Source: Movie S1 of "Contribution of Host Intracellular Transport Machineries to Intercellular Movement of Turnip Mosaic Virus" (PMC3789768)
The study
The authors deliver turnip mosaic virus (TuMV) into Nicotiana benthamiana leaves with Agrobacterium and use a two-colour reporter to study whether and how host transport systems contribute to movement of the virus between cells.

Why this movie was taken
It is part of the basic description of the reporter, with no inhibitor or mutant. One plasmid carries both an infectious TuMV genome expressing 6K2:mCherry (red, reports virus protein production) and a separate cassette for GFP-HDEL (green, an endoplasmic reticulum marker not made by the virus). By design, cells that received the plasmid should show green and red; cells infected only by virus arriving from other cells should show red alone. An infiltrated leaf, still attached to the plant, was imaged at the perimeter of the infiltrated area from 72 h after infiltration. Single merged panel: 5×5 tiled confocal images, 10× objective, three-dimensional rendering of 5 z sections. One frame per hour for 17 h; clock at upper left (0 h = start of imaging). Scale bar 1 mm.

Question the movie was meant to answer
Do the areas occupied by red and green signal change over time at the edge of the infiltrated zone, and if so, where and how fast?

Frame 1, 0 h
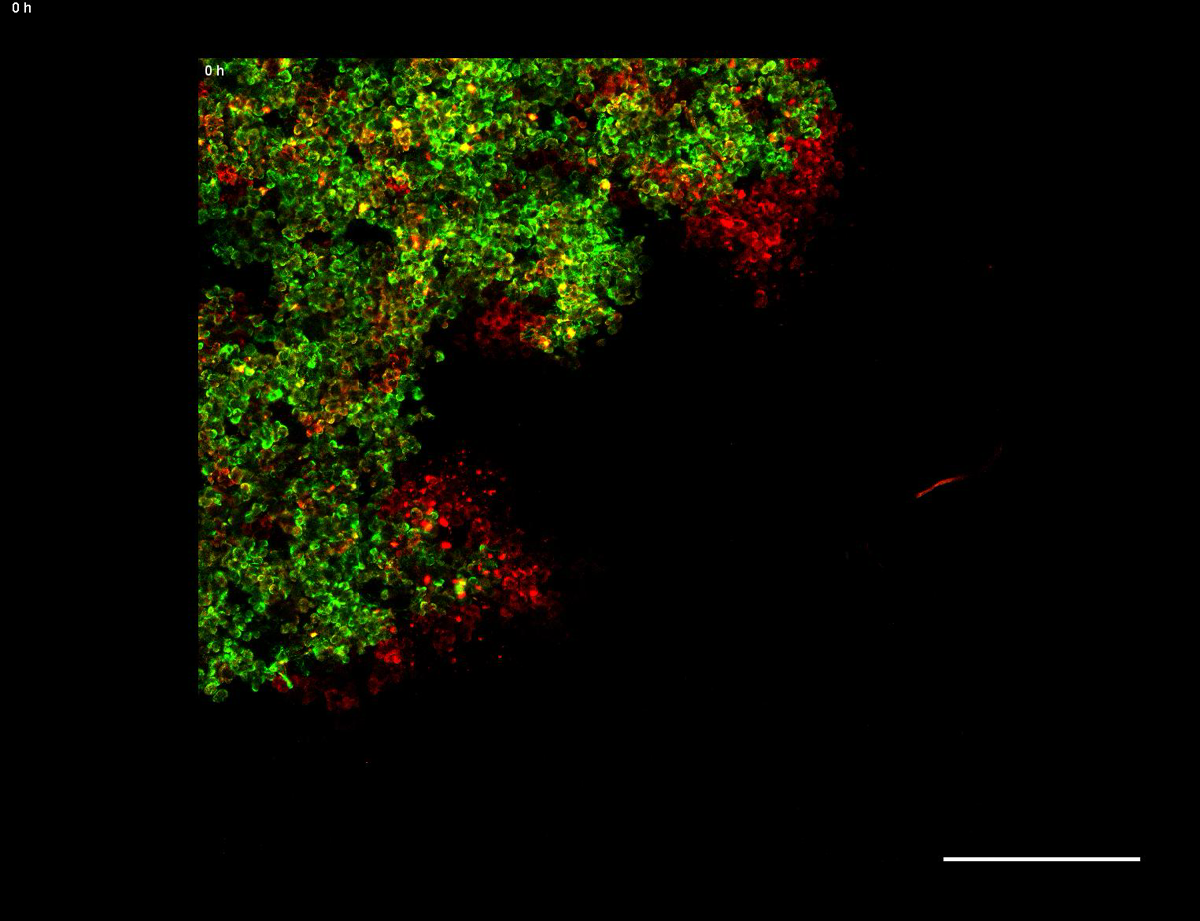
This is the leaf of a living *N. benthamiana* plant, where cells are joined by plasmodesmata, the cytoplasmic channels a plant virus must use to cross walls. TuMV is a positive-strand RNA virus. From other work, its 6K2 protein remodels ER membrane into replication vesicles, some of them motile, so 6K2:mCherry mainly reports a cell making viral protein, although a few tagged vesicles can themselves cross into a neighbour during infection (PMC3885808). GFP-HDEL is retained in the ER and encoded outside the viral genome, so it should stay in cells that received the plasmid. The movie asks whether the infected area outgrows that founder population.

At 72 h after infiltration, the infiltrated tissue is densely packed with GFP-HDEL cells, most also carrying 6K2:mCherry, so founder cells are already producing virus. Cells with mCherry alone form patches up to roughly half a millimetre deep, several cells, beyond the GFP margin. The virus has probably already moved through several rounds of cell-to-cell infection, although weak GFP expression could mimic this in individual cells, especially the mCherry-only ones inside the infiltrated zone. The patches are discontinuous: some GFP-bearing margin directly borders unlabelled tissue, suggesting that escape began at different times or places. One frame gives position, not speed.

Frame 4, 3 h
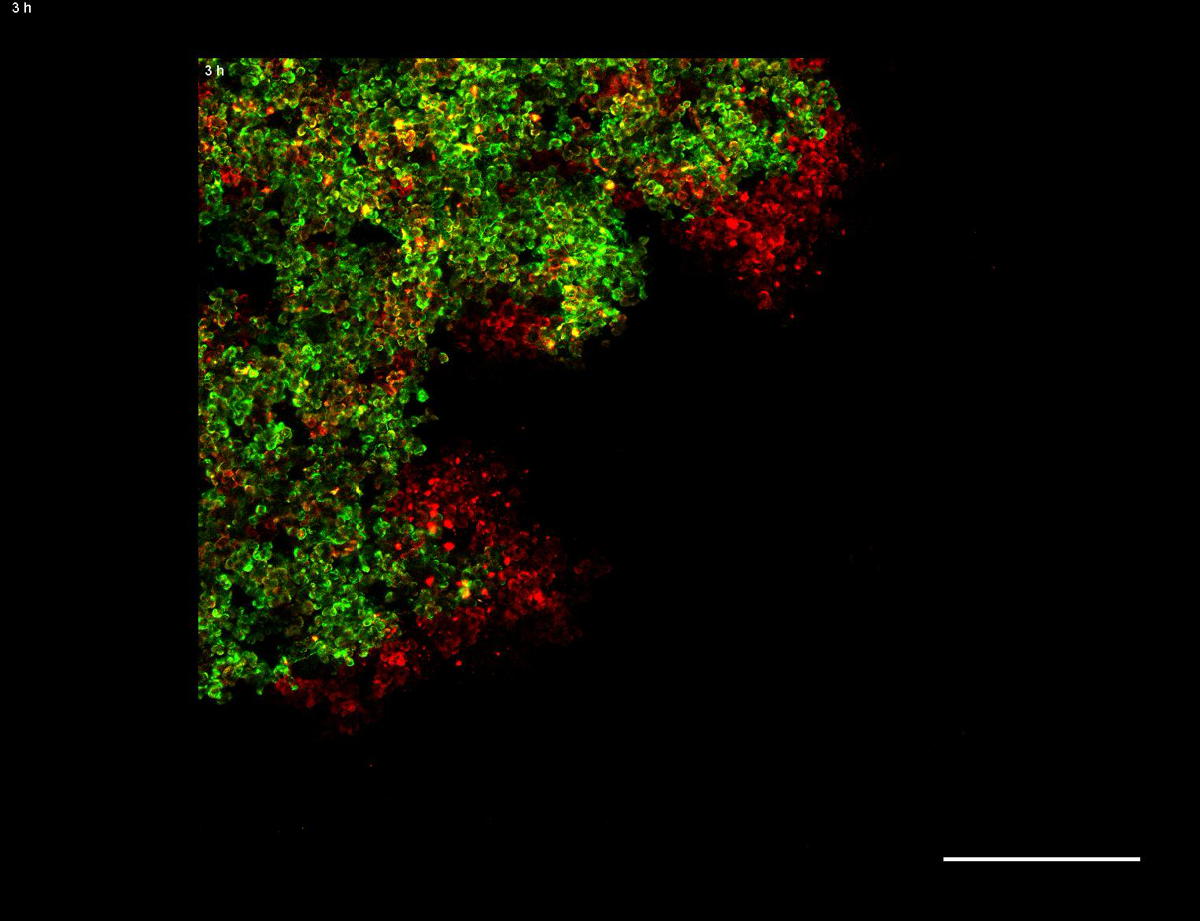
The infection is expanding into tissue that never received the plasmid. At the outer edges of the mCherry-only patches, previously dark or barely detectable cells now carry 6K2:mCherry, while the GFP-HDEL margin keeps its outline apart from a slight shift of the whole leaf. That contrast argues against leaf growth or drift as the cause and supports the marker staying in founder cells.

The visible edge gains about 0.1 mm at most in 3 h, one or two cells, clearest on the outer flank and lower border of the patch at the lower end of the margin. New signal at the edge is dim and cells behind it are brighter, as expected if the outermost cells were infected most recently. The virus itself probably entered earlier: its RNA must be translated and mCherry must mature before a cell shows, so some of this gain may be protein building up in cells already invaded. Stretches of GFP margin without a patch remain bare, so spread mainly extends existing patches.

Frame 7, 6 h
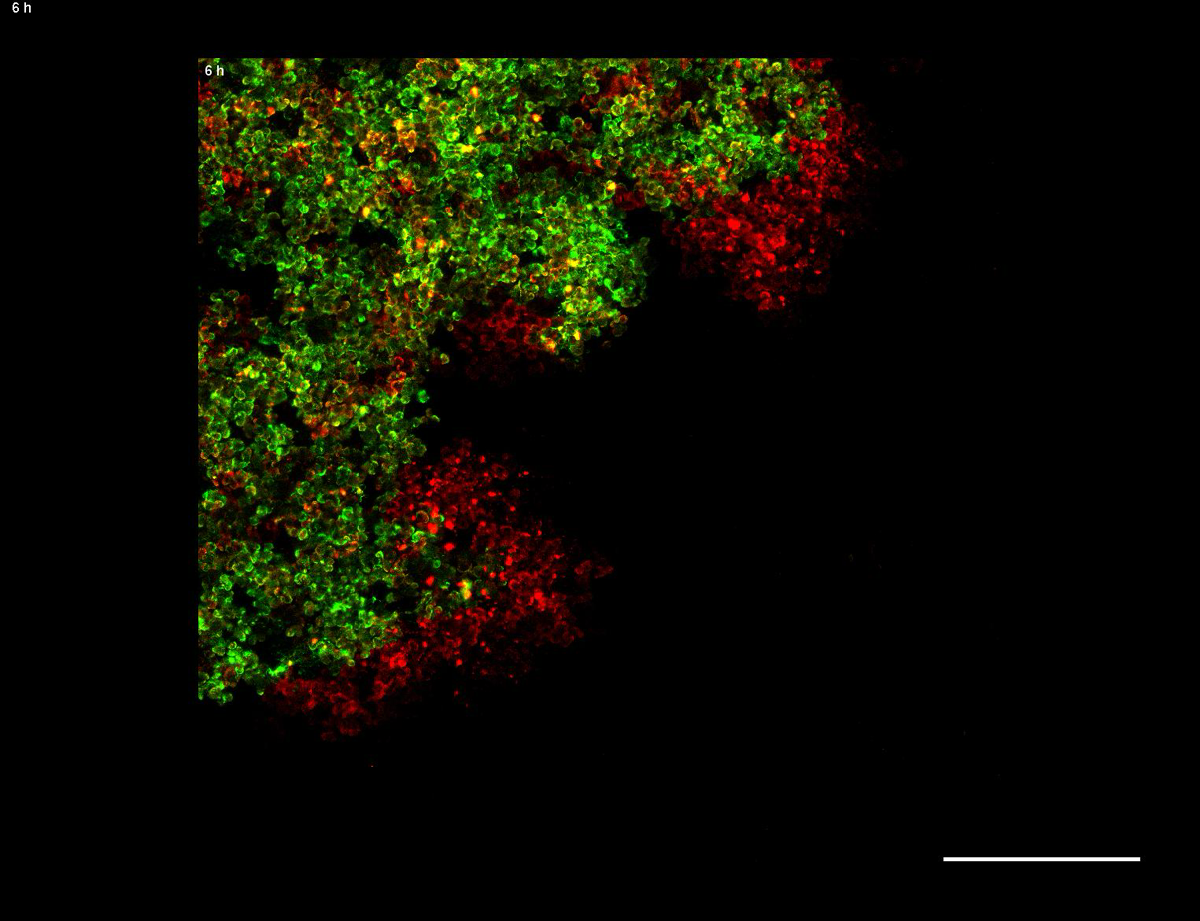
The virus keeps recruiting new cells at the patch borders. The small patch in the recess between GFP-HDEL lobes now shows this best: dim 6K2:mCherry cells appear along its free side, barely detectable after the first hour and clearer over the next two, adding about 0.1 mm, or one to two cells. The upper and lower patches gain similar or smaller amounts. At this pace a new cell row becomes visible roughly every two to three hours.

A few faint cells that already stood ahead of the lower patch have brightened in place. This supports the earlier idea that a cell is invaded first and then fills with viral protein, probably as replication amplifies its RNA, so the visible edge trails the true front.

GFP-HDEL keeps its outline, and the bare margin between the middle and lower patches has still released no visible infection. Very faint mCherry beyond the upper patch, at the limit of the imaged area, may connect to infected cells outside it.

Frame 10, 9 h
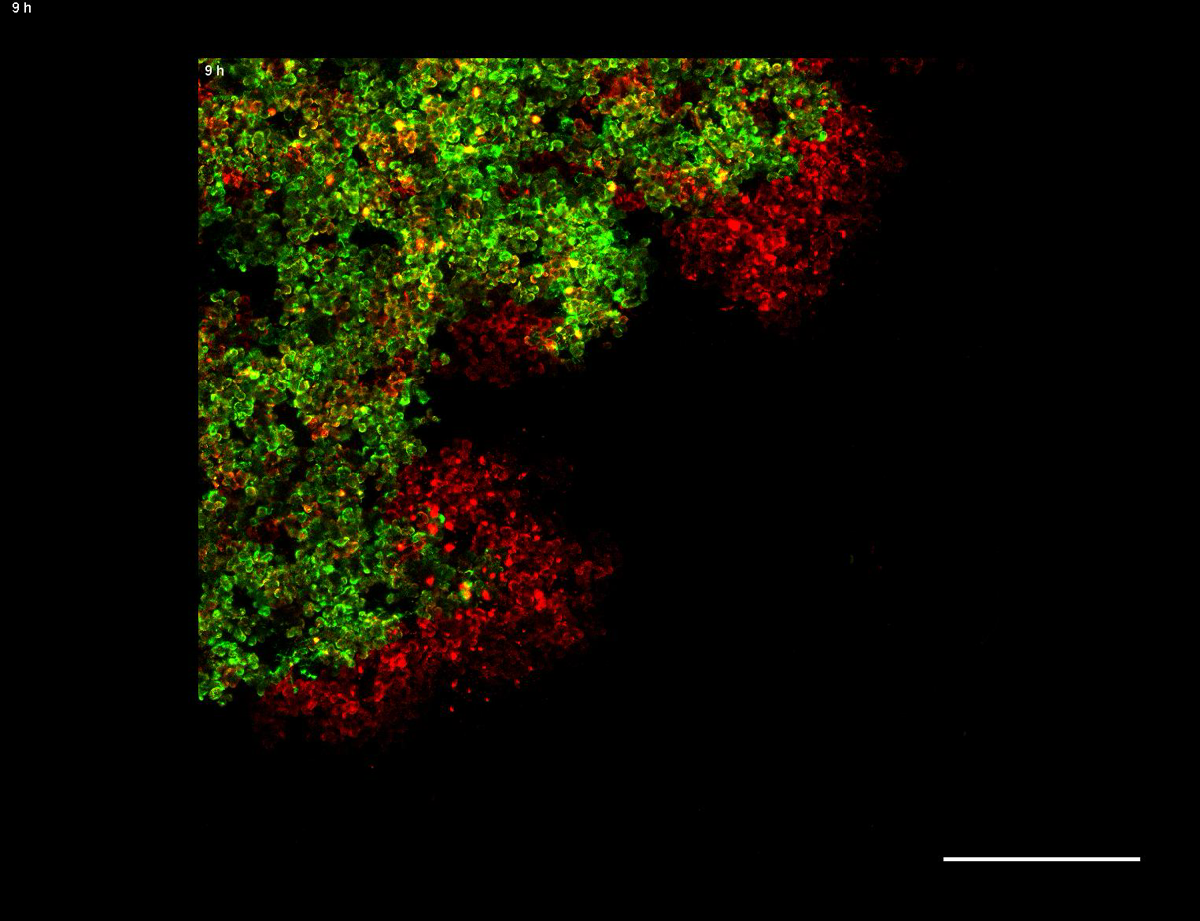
The virus keeps moving outward, and two stages of infection now show side by side. In the small patch between GFP-HDEL lobes, the rim cells that were barely visible at 6 h have filled with 6K2:mCherry, with little new ground gained beyond them. This fits replication and translation building up over a few hours after entry. Elsewhere new cells light up: the outer flank of the upper patch gains up to about 0.1 mm, and dim cells appear along the lower patch's underside and in the indentation on its upper outer flank. Cells in such indentations have infected neighbours on more than one side, so they may receive virus by several routes.

The faint mCherry beyond the upper patch has brightened and extended along the imaging limit, which makes infected cells there more likely, though their source lies out of view. GFP-HDEL keeps its outline, and the bare margin between the middle and lower patches still shows no escape.

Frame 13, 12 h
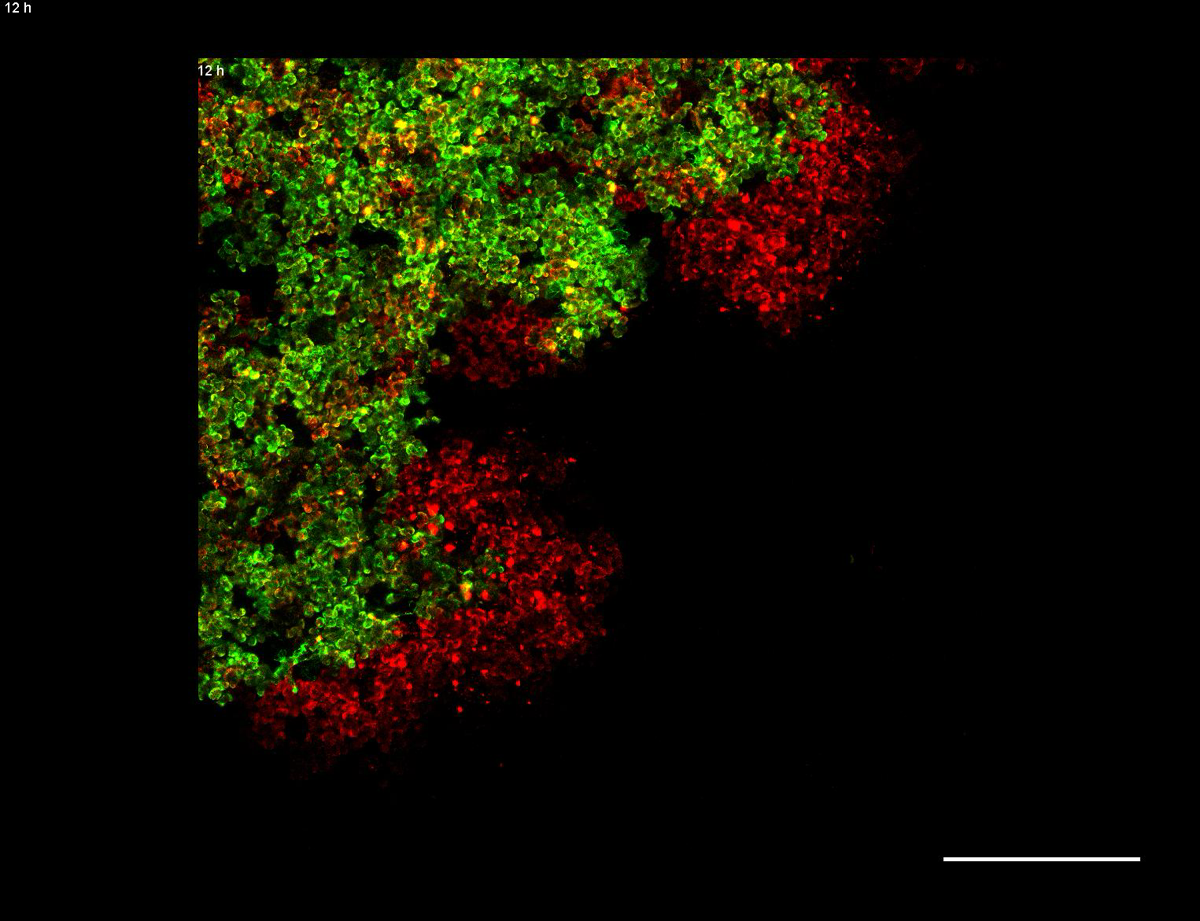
The virus keeps taking new tissue at an undiminished pace while the cells it has just entered fill. The mCherry-only area outside the founder zone grows by about 0.11 mm² per hour, much as in the earlier intervals. In the indentation on the lower patch's upper outer flank, cells that were dim at 9 h brighten steadily with 6K2:mCherry, and new ones join them, so the notch is filling in. This again fits viral protein building up over hours after entry. New dim cells extend the lower patch's underside and the upper patch's outer flank by roughly 0.05–0.1 mm, and a faint fringe appears at the lower patch's end along the infiltrated margin. The lower patch's outermost bulge and the small patch's free border barely move.

Spread is therefore uneven around each patch. Local differences in plasmodesmata, veins or cell age could cause this, but so could differing delays before mCherry becomes detectable; the movie cannot separate them.

GFP-HDEL keeps its outline, so founder cells still do not account for the gain. On the GFP lobe's outer flank, facing the upper patch, a small mCherry spot has brightened steadily and now stands out, possibly a new exit point, with almost nothing visible beyond it yet. The bare margin between the middle and lower patches remains uninfected as far as the reporter shows.

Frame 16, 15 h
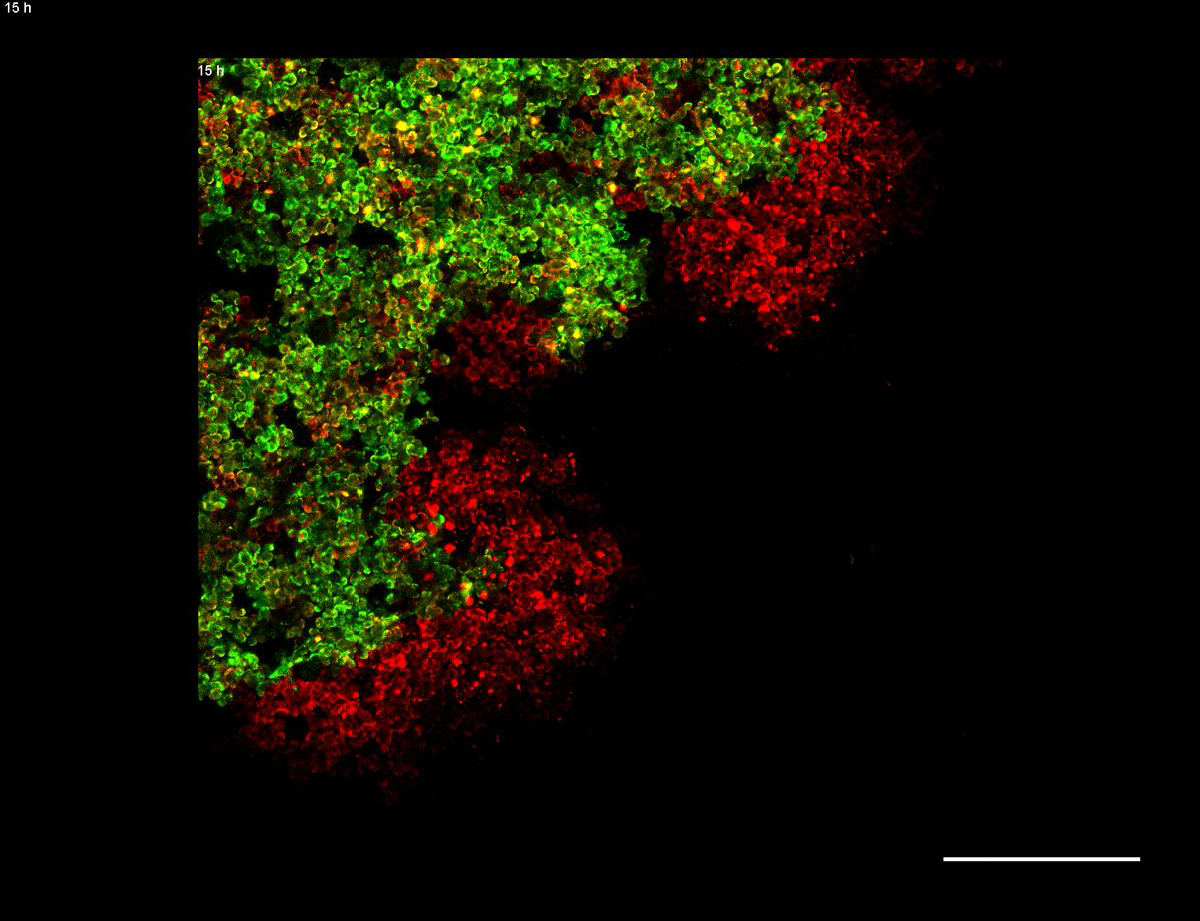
The virus is still crossing into new cells on most sides, but unevenly. Along the lower patch's underside, cells that were barely detectable at 12 h fill with 6K2:mCherry over the next three hours, and a new dim fringe appears about 0.15 mm beyond them, two to three cells. The notch on its upper outer flank and its upper edge also fill in. The upper patch gains up to 0.15–0.2 mm as a dim fringe on the upper part of its outer flank and about 0.07 mm at its lower tip. Infected cells that stood apart from it at the imaging limit have brightened, and the space between is closing.

The lower patch's outermost bulge and the small patch's free border again advance little, with only a few faint cells ahead. Their lag has now lasted through two intervals, so a local barrier or slower replication is plausible, though neither is shown.

The upper patch's near flank advances about 0.1 mm toward the GFP lobe, and by 14–15 h faint mCherry shows in the gap between them, including just beyond the spot on the lobe's flank. The virus could be arriving from the patch, from that spot or from both.

GFP-HDEL keeps its outline. The margin between the middle and lower patches stays bare, although the patches on either side now approach to about 0.2 mm: neighbouring founder cells alone are not enough to produce visible escape there.

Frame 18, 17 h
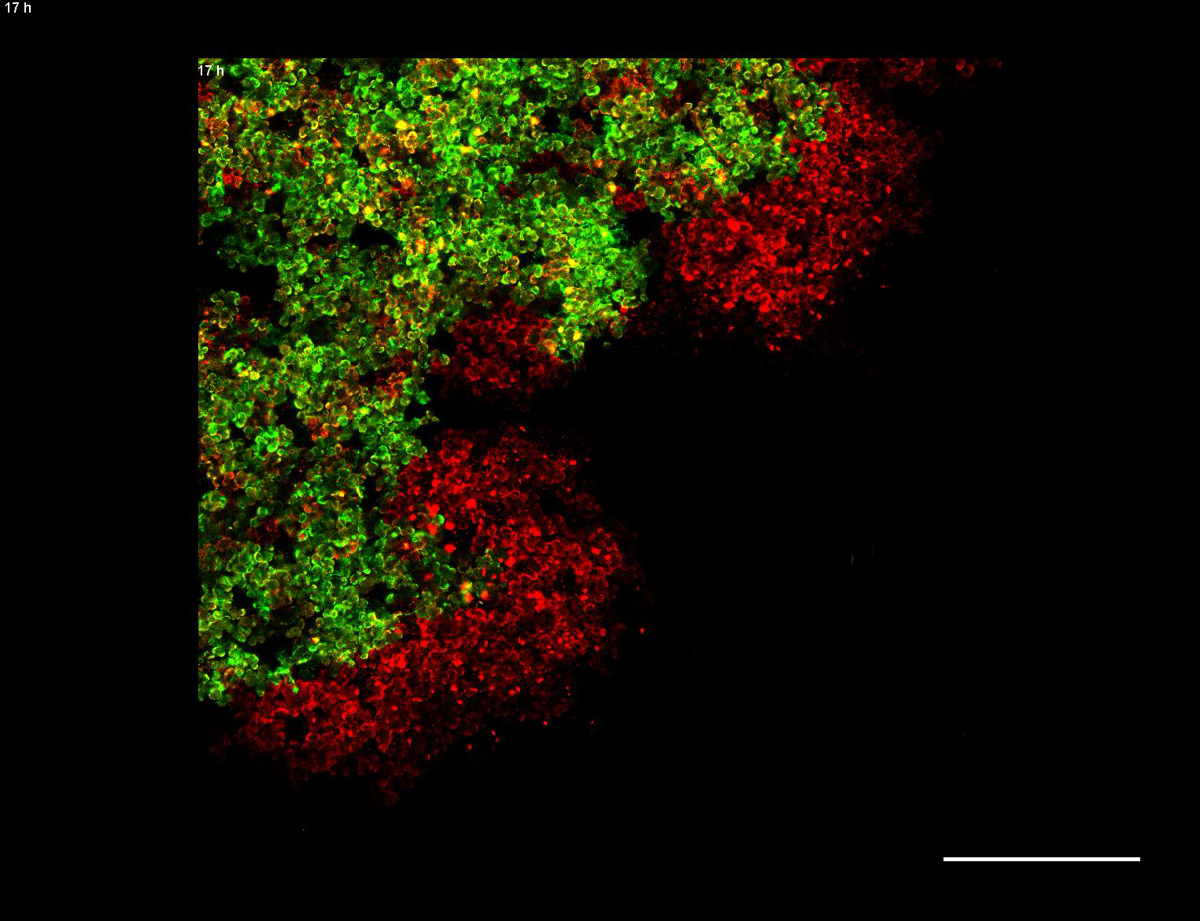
The virus is still advancing as the movie ends, and the most telling gain is in the gap between the GFP lobe's outer flank and the upper patch. The faint 6K2:mCherry seen there at 15 h has grown two- to fourfold, and dim cells now bridge the gap. Some lie beside the spot on the lobe, which keeps it possible as an exit point, but the upper patch's near flank had been advancing toward the lobe for hours and could equally have supplied the virus.

The lower patch's underside also keeps recruiting and filling cells, and dim cells extend its end along the infiltrated margin. Its lagging bulge gains a faint fringe of well under 0.1 mm, so it is slow rather than blocked. The small patch's free border gains only about half a cell.

GFP-HDEL keeps its outline. The margin between the middle and lower patches still shows no escape of its own, but the two patches have closed in from either side until only about 0.15 mm separates their faint fringes. Across the movie, the faster borders gain roughly 0.08 mm per 3 h, about a cell every two to three hours, while founder territory stays fixed. This supports cell-to-cell spread, probably through plasmodesmata, although the reporter shows viral protein, not the crossing itself.

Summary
Founder cells that received the plasmid make GFP-HDEL and launch TuMV; cells invaded later show only 6K2:mCherry. At 0 h, 72 h after infiltration, the virus already occupied mCherry-only patches outside the founder margin. Through 3–6 h it added cells along the patch borders, and faint cells ahead of the lower patch brightened. By 9 h the small patch's newest rim cells had filled with viral protein, but its free border then gained little. From 9 to 15 h the virus filled the lower patch's notch and advanced along its underside and the upper patch's outer flank, while the lower patch's outer bulge slowed. From 14–15 h faint infection appeared between the GFP lobe and the upper patch, and by 17 h dim cells bridged that gap. Founder territory kept its outline throughout. Cells generally appeared dim and then brightened far more than the founder signal did, so the visible front probably trails virus entry. Passage of 6K2 vesicles carrying viral RNA between cells is known from other work (PMC3885808); this movie does not show it.

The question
Yes: the mCherry area grows outward, while the GFP-HDEL area does not measurably change. Comparing 0 h with 17 h shows this best: mCherry-only area outside the founder zone at least triples, from about 0.9 to 2.9 mm², adding about 0.11 mm² per hour until 12 h and roughly 0.13–0.16 afterwards, probably helped by a longer front. The lower patch's underside and the upper patch's outer flank gain about 0.4–0.5 mm, averaging 25–30 µm per hour, or about one cell every two to three hours. The lower bulge gains about 0.4 mm, mostly by 9 h. The small patch gains only about 0.2 mm, mostly by 9 h, and some founder margin stays bare. The movie answers where clearly and how fast partly: one leaf, hourly frames and delayed mCherry detection limit the rate. Inside the infiltrated zone, mCherry brightens by about a quarter, but GFP rises by nearly a fifth alongside it and their ratio is flat after about 3 h, so no separate spread is shown there.

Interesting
1. Founder cells along the bare margin and the GFP lobe's outer flank carry less mCherry relative to GFP at 0 h (ratio about 0.5–0.6) than those bordering patches (about 0.8–1.2), though few lack it. They may support less replication, which could explain why nearby tissue stays uninfected for so long. Confidence is low, because infected cells overlying a patch's base would raise the ratio there, and founders deep inside resemble the bare margin. Single-plane imaging and in situ detection of viral RNA would test it.

2. Most dark pockets inside the infiltrated zone stay dark for 17 h, and the lower patch leaves one near its underside, ringed by infected cells from 12 h. These could be resistant cells, veins, air spaces or tissue outside the imaged depth. I favour anatomy, with low confidence. A cell-wall stain, transmitted light and deeper z stacks would distinguish these.

3. Cells behind the front keep strong mCherry, with no obvious clearing. Replication may continue there, or stable protein may outlast it; the persistence is clear, its cause is not. Photoconverting a 6K2 fusion would reveal new synthesis, and negative-strand RNA detection would support ongoing replication.

